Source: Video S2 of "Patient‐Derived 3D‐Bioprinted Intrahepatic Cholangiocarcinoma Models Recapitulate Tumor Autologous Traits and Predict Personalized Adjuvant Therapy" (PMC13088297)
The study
The authors isolate primary cells from surgically removed human intrahepatic cholangiocarcinoma (ICC, a bile duct cancer of the liver), mix them into a light-cured hydrogel of 6.5% GelMA and 0.5% HAMA without Matrigel, print small grid-shaped constructs (5 × 5 × 0.8 mm), culture them, and compare them with the original tumors and test drugs on them.

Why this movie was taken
It is part of the morphological description of the printed constructs in culture. It appears to be bright-field imaging, with no fluorescent marker. The text cites Videos S2–S8 together for patients ICC32, ICC06 and ICC29, and Videos S4–S8 for ICC29, so this one is probably ICC32 or ICC06, but the patient is not stated. No drug treatment is mentioned for it. Culture day, frame interval and scale are not given. The first and last frames look different in magnification or focus, so it may be a live survey through the gel rather than a time-lapse; this is unsure.

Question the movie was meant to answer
What form and arrangement do the patient-derived cells have in the printed hydrogel?

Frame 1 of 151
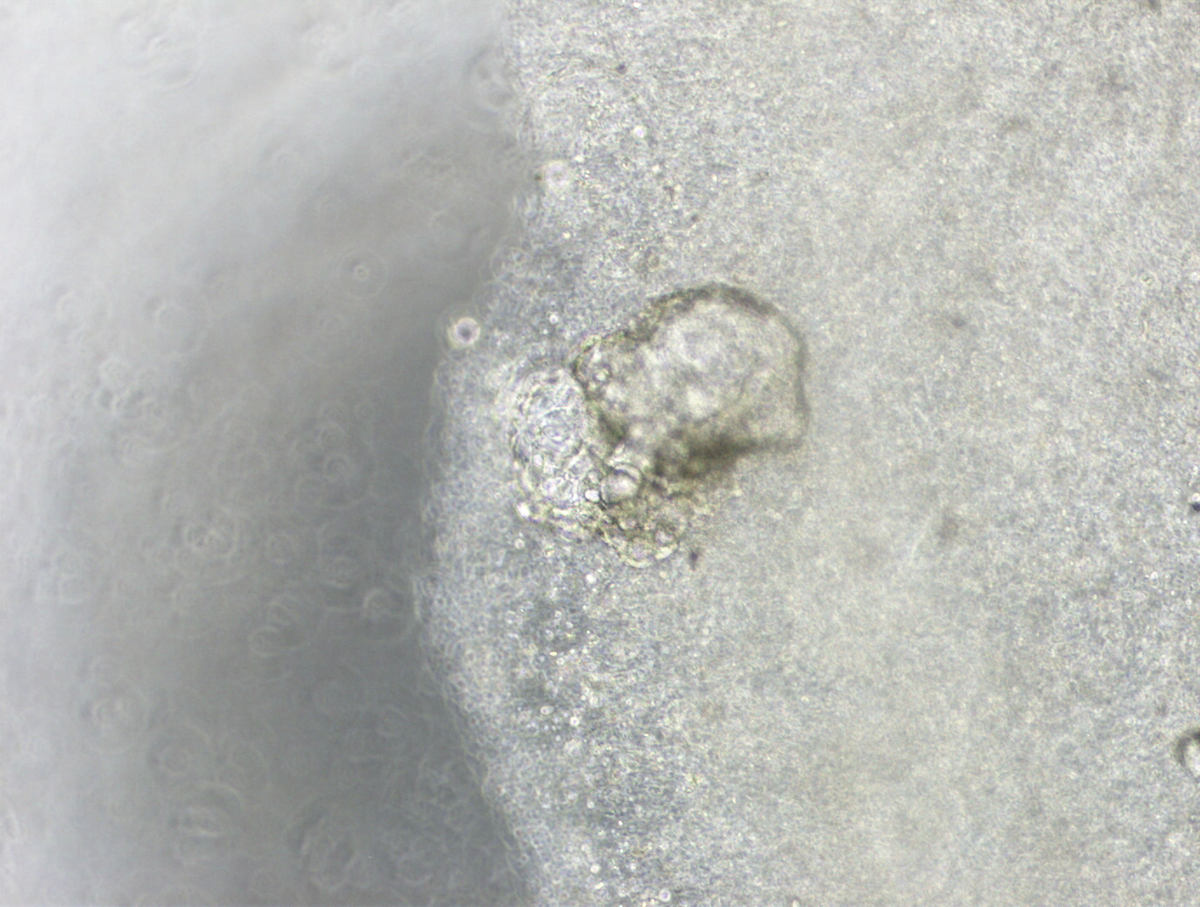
The system is a piece of human bile duct cancer rebuilt in a printed gel. Cholangiocarcinoma cells derive from or resemble biliary epithelium, which normally lines ducts, holds together through cadherin junctions and tight junctions, and faces a lumen with its apical side. The GelMA gives cells integrin-binding and protease-cleavable sites, and the HAMA offers hyaluronan, a CD44 ligand. In other 3D cultures, such cells build either hollow cysts or solid clusters, depending on how much polarity they keep. The movie asks which form these patient cells take without Matrigel.

Here the tumor cells have formed, or kept from the original tissue fragment, a multicellular cluster of joined lobes near the edge of the grainy gel. The largest lobe has a smooth, sharply bounded outline with a darker rim around a paler interior, so its cells are cohesive and may enclose a lumen, though a dense, domed solid mass could look similar in bright field. Toward the gel edge, a smaller second lobe has its own rim and is crowded with small curved profiles; beside it lie a clear sphere and a still smaller lobe. These profiles could be packed cells, vesicles or dying cells. Faint round profiles beyond the edge are probably cells or debris at another depth. One frame cannot show growth or viability.

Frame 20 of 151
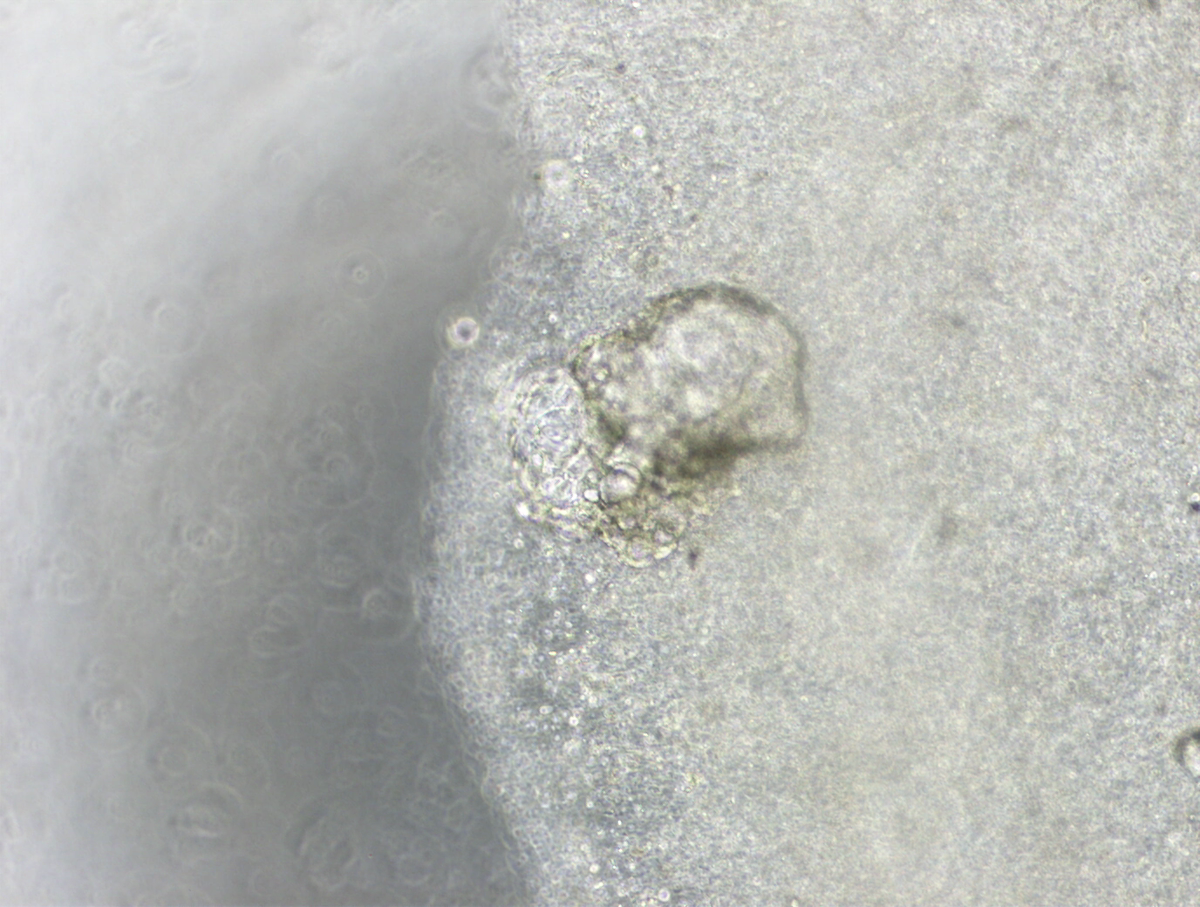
The tumor cluster holds its form over these frames: the smooth lobe keeps its outline, the rimmed second lobe toward the gel edge stays in place beside it, and no cell visibly divides, detaches or crawls into the matrix. The rounded cell or particle at the gel boundary also stays put, so it is probably held by the gel or resting on it rather than floating freely.

This stillness does not mean the cells are inactive. Epithelial cells in other 3D gels take many hours to divide, expand a lumen or migrate, because they must remodel junctions and the surrounding polymer; cholangiocarcinoma clusters filmed elsewhere needed about half a day to polarize and open a lumen [PMC7903752]. If these frames span only seconds of live viewing, a living cluster and a dead one would look equally still. The interval therefore supports a stable, cohesive arrangement but leaves open whether the lobes are hollow or solid, and whether their cells are viable.

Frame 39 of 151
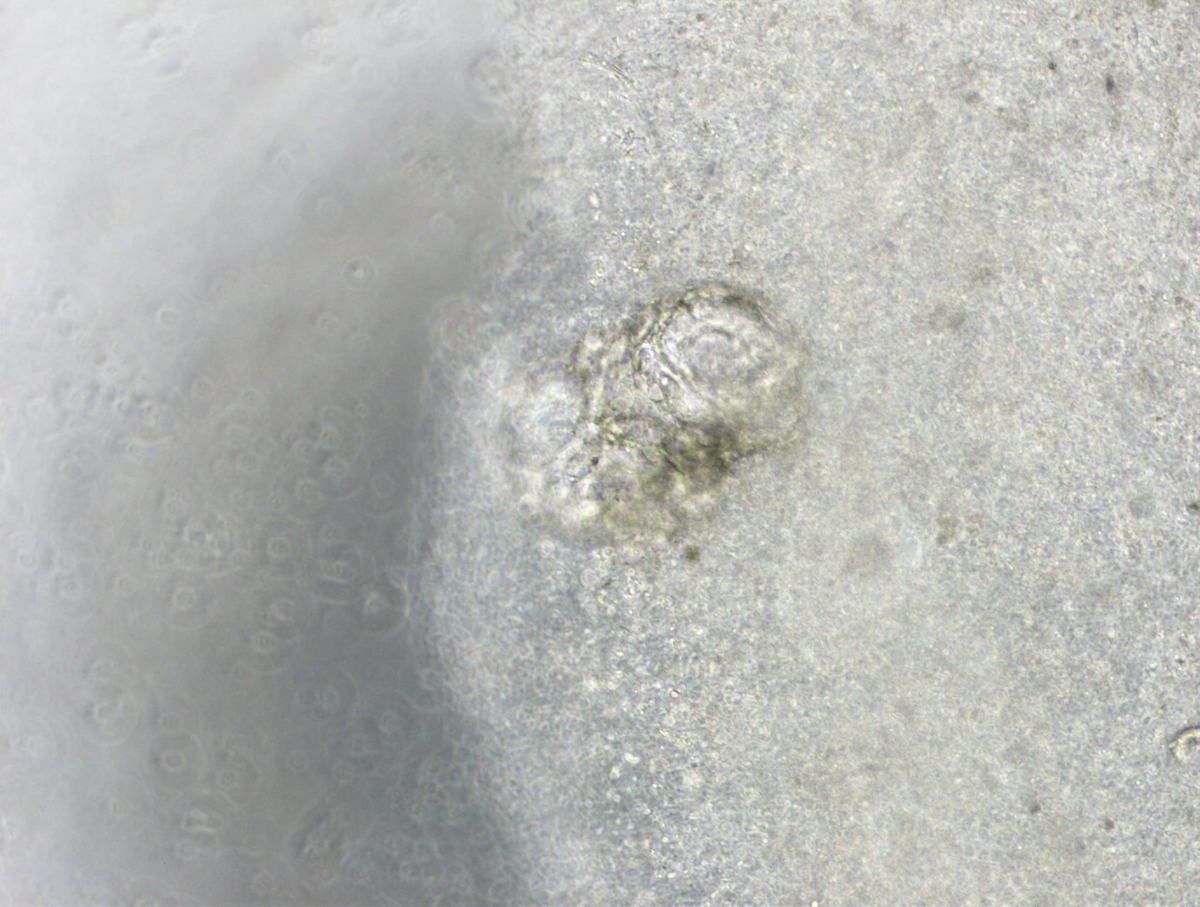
The tumor cells form a cluster with real depth, whose parts occupy different levels of the gel. The second lobe near the gel edge blurs, with the clear sphere and small lobe beside it, while the large lobe's upper part shows curved, nested contours within its outline. Specks in the surrounding gel sharpen or fade over the same frames, and round profiles beyond the edge become clearer, so this is mainly a change of focal plane, not cells rearranging.

The large lobe's smooth boundary gives way to a smaller rounded contour as focus shifts, as expected for a domed or rounded body. Its nested contours could be folded or layered epithelium, or the wall of a cavity; refraction at a curved surface could produce them too, so a lumen remains unproven. The persistently dark region below the lobe is probably thicker, denser cell material or debris. Cohesion between the lobes probably depends on cadherin junctions and shared matrix, though neither is visible here. The earlier stillness probably covered only seconds, so it says little about long-term stability.

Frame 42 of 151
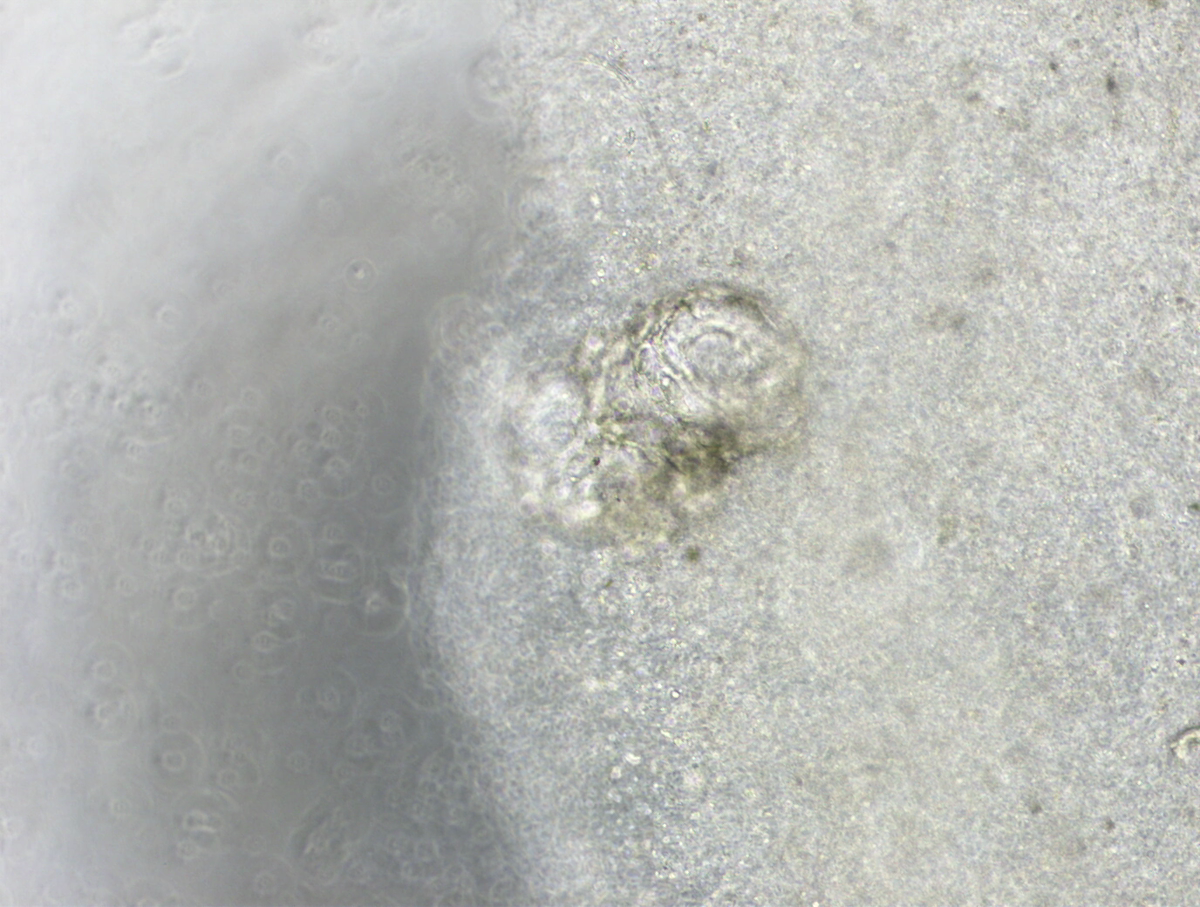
The tumor cluster does not visibly change: the large lobe, the second lobe at its gel-edge side and the dense region below keep the same positions relative to one another, and no cell divides, detaches or moves into the matrix. Inside the large lobe, the innermost rounded contour looks slightly tighter and clearer while the outer outline stays put. The plane of focus is probably still moving a little through a curved body, since cells cannot rebuild an epithelial wall or pump fluid into a lumen this evenly without shifting their neighbours.

The closed inner contour keeps nearly the same center as focus shifts, which fits either a small cavity lined by cells or the cap of a solid dome. In other biliary cysts, a lumen is confirmed by apical markers or optical sections, and this movie has neither, so whether these cells have kept that polarity remains open.

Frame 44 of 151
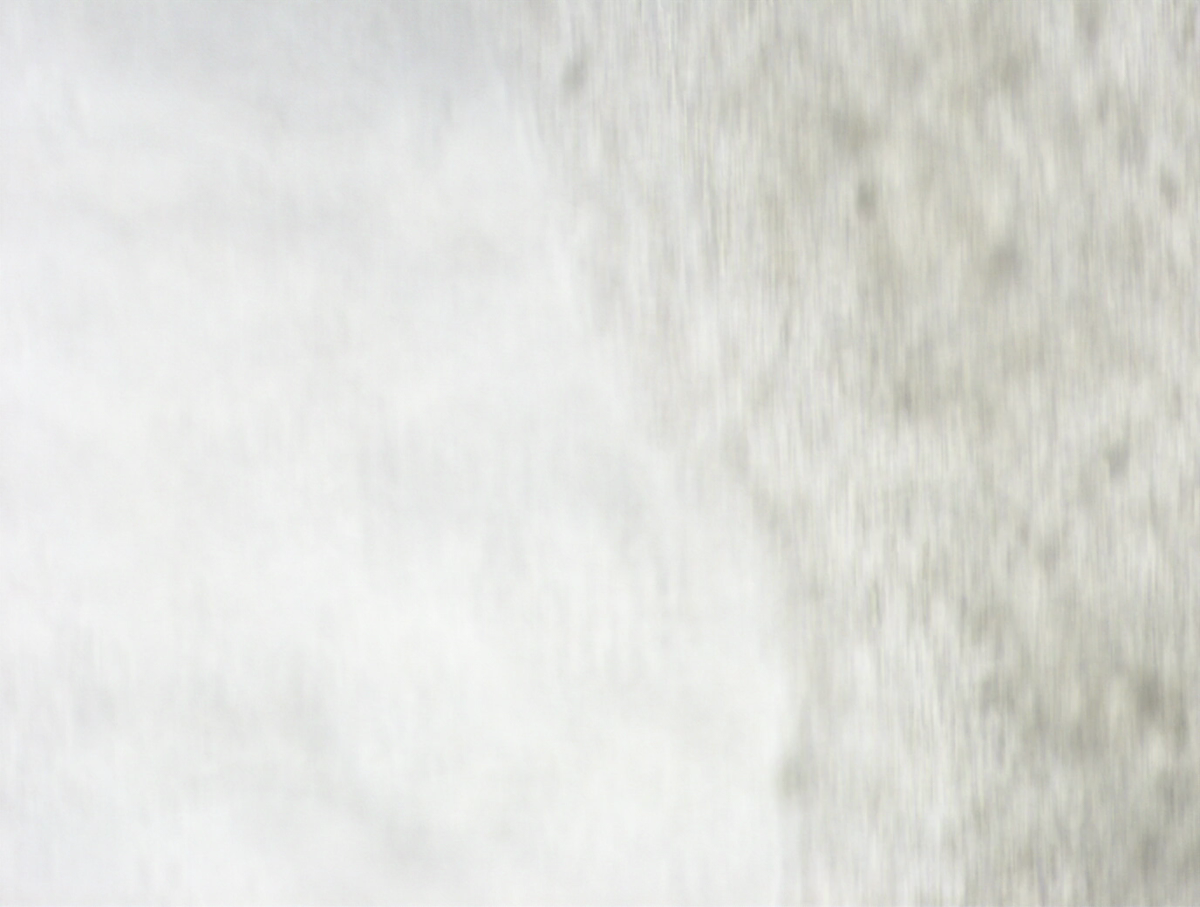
The tumor cluster has not dissolved or migrated; the view has moved to another stretch of the construct. It was intact one frame earlier, and now the whole gel is drawn into parallel streaks, as when the stage moves during an exposure. No cell process could remove a cohesive multicellular body and reshape the gel edge in one step, because invasion, shedding or death would leave cells, debris or a cavity behind.

This makes the movie very probably a live survey, perhaps with a cut, and strengthens the reading that the earlier stillness spanned only seconds. It therefore says little about growth, motility or viability.

The gel here carries scattered dark, blurred specks but no recognizable large cluster. They could be single cells, small aggregates or debris out of focus. Patchy clustering would fit printed cells or fragments that grow where they are trapped, but this frame is too smeared to show how the cells are distributed.

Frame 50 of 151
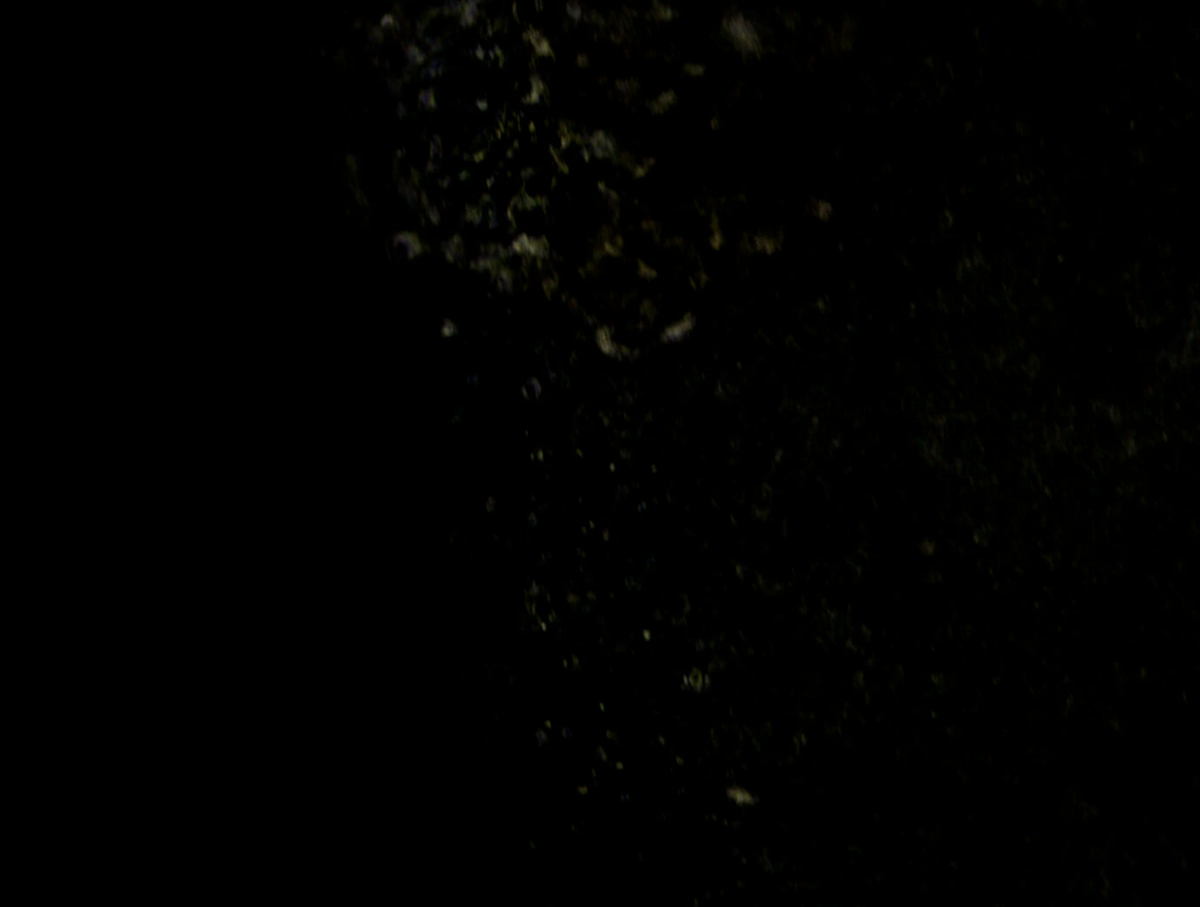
The tumor cells reappear as a crowded, multicellular cluster at the gel edge, with much smaller, separate bodies scattered along that edge beside it. The image was lost completely for several frames and then returned very dim, so only the brightest rims of cells and gel grains rise above black. The smooth area beside the gel edge was already shaded in the first view, so its darkness needs no special optics. With no fluorescent marker reported, the bright points are not evidence of a signal switching on, or of viability.

Cell membranes, nuclei and vesicles bend light more than medium does, so the cluster's many small arcs fit packed, rounded cells or vesicles. A bright crescent along one rounded border suggests a curved surface, but not whether it encloses a lumen. The arrangement matches the lower part of the second lobe and the small lobe of the first cluster at about twice the size. This is therefore very probably the same mass under a stronger objective, and its larger size is not growth. The scattered points could be single cells, small aggregates or debris.

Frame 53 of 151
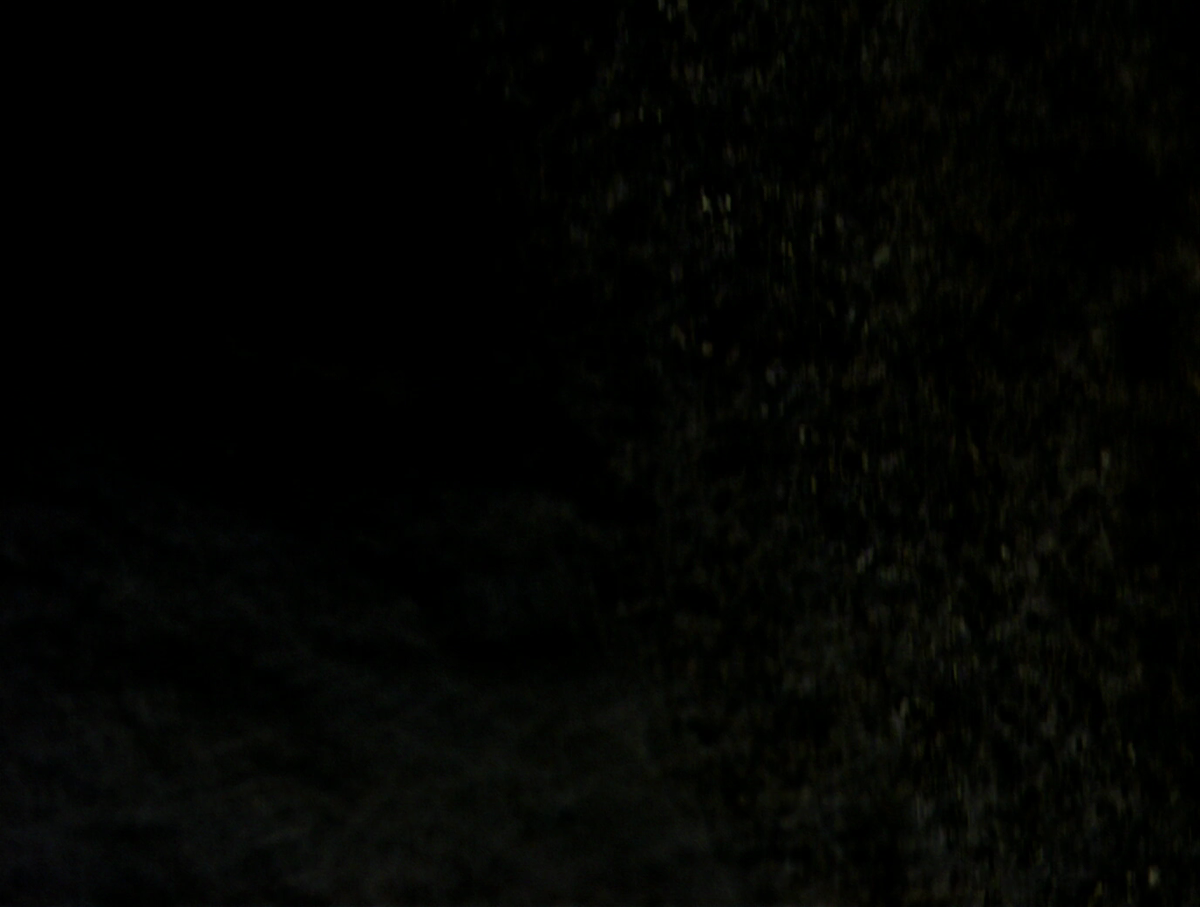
Tumor cells, or bodies the size and shape of cells, also lie in the smooth area beside the grainy gel. Early in the interval, a loose, branching group of rounded profiles appears there, some touching and others separate, with ringed outlines from bodies at different depths. In Video S3 of the same study, the openings of the printed grid look equally smooth, so this area is probably an opening or the medium beside the construct, and the group may lie on its floor.

The loose group could come from weak cell-cell adhesion, cells settling together, or a fragment breaking up; without the earlier history, these cannot be separated. It contrasts with the compact, smooth-edged lobes seen first. If it lies outside the gel, it says more about cells that escaped or were shed than about growth within the matrix.

The group is gone two frames later because the view moves on, not because cells disperse. The current streaked grains and faint fibrous texture, still in very low light, show no identifiable cells and say nothing about viability.

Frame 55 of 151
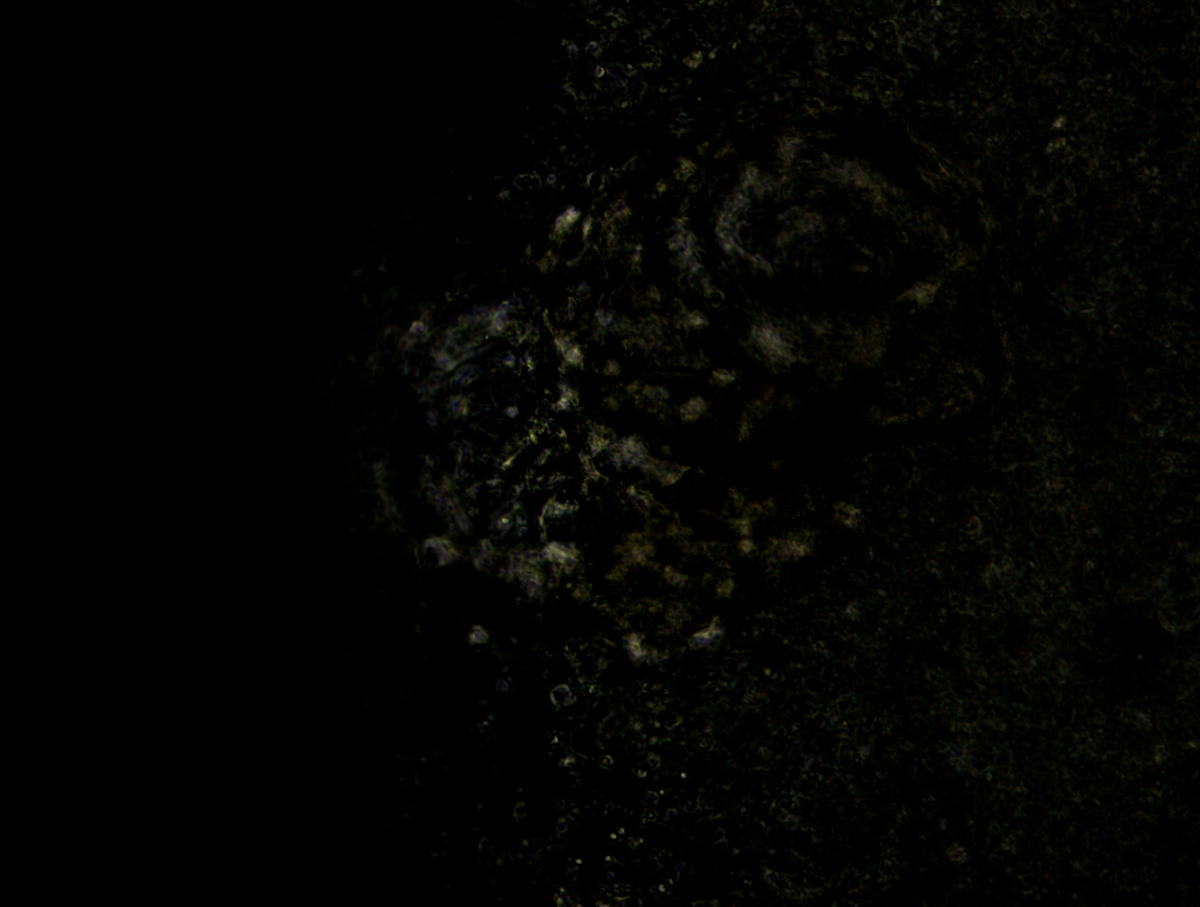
The tumor cells here form one large, lobed mass near the gel edge. It came into view in a single step and then kept the same layout, so the view moved and the mass did not assemble. Its nested curved contours deeper in the gel and crowded small profiles toward the edge match the first cluster's layout at about twice the size, so this is the same mass under a stronger objective, not a mass that has grown.

Only the brightest parts rise above black in this low light. The gel around the edge-side lobe may therefore be hidden, and its apparent bulge into empty space cannot be taken as outgrowth. The packed arcs fit many cell or vesicle borders. The curved bands around a darker interior fit folded epithelium or a cavity wall, but thick or out-of-focus tissue could also look dark, so a lumen remains unproven. Separate ringed bodies along the edge could be single cells or shed debris.

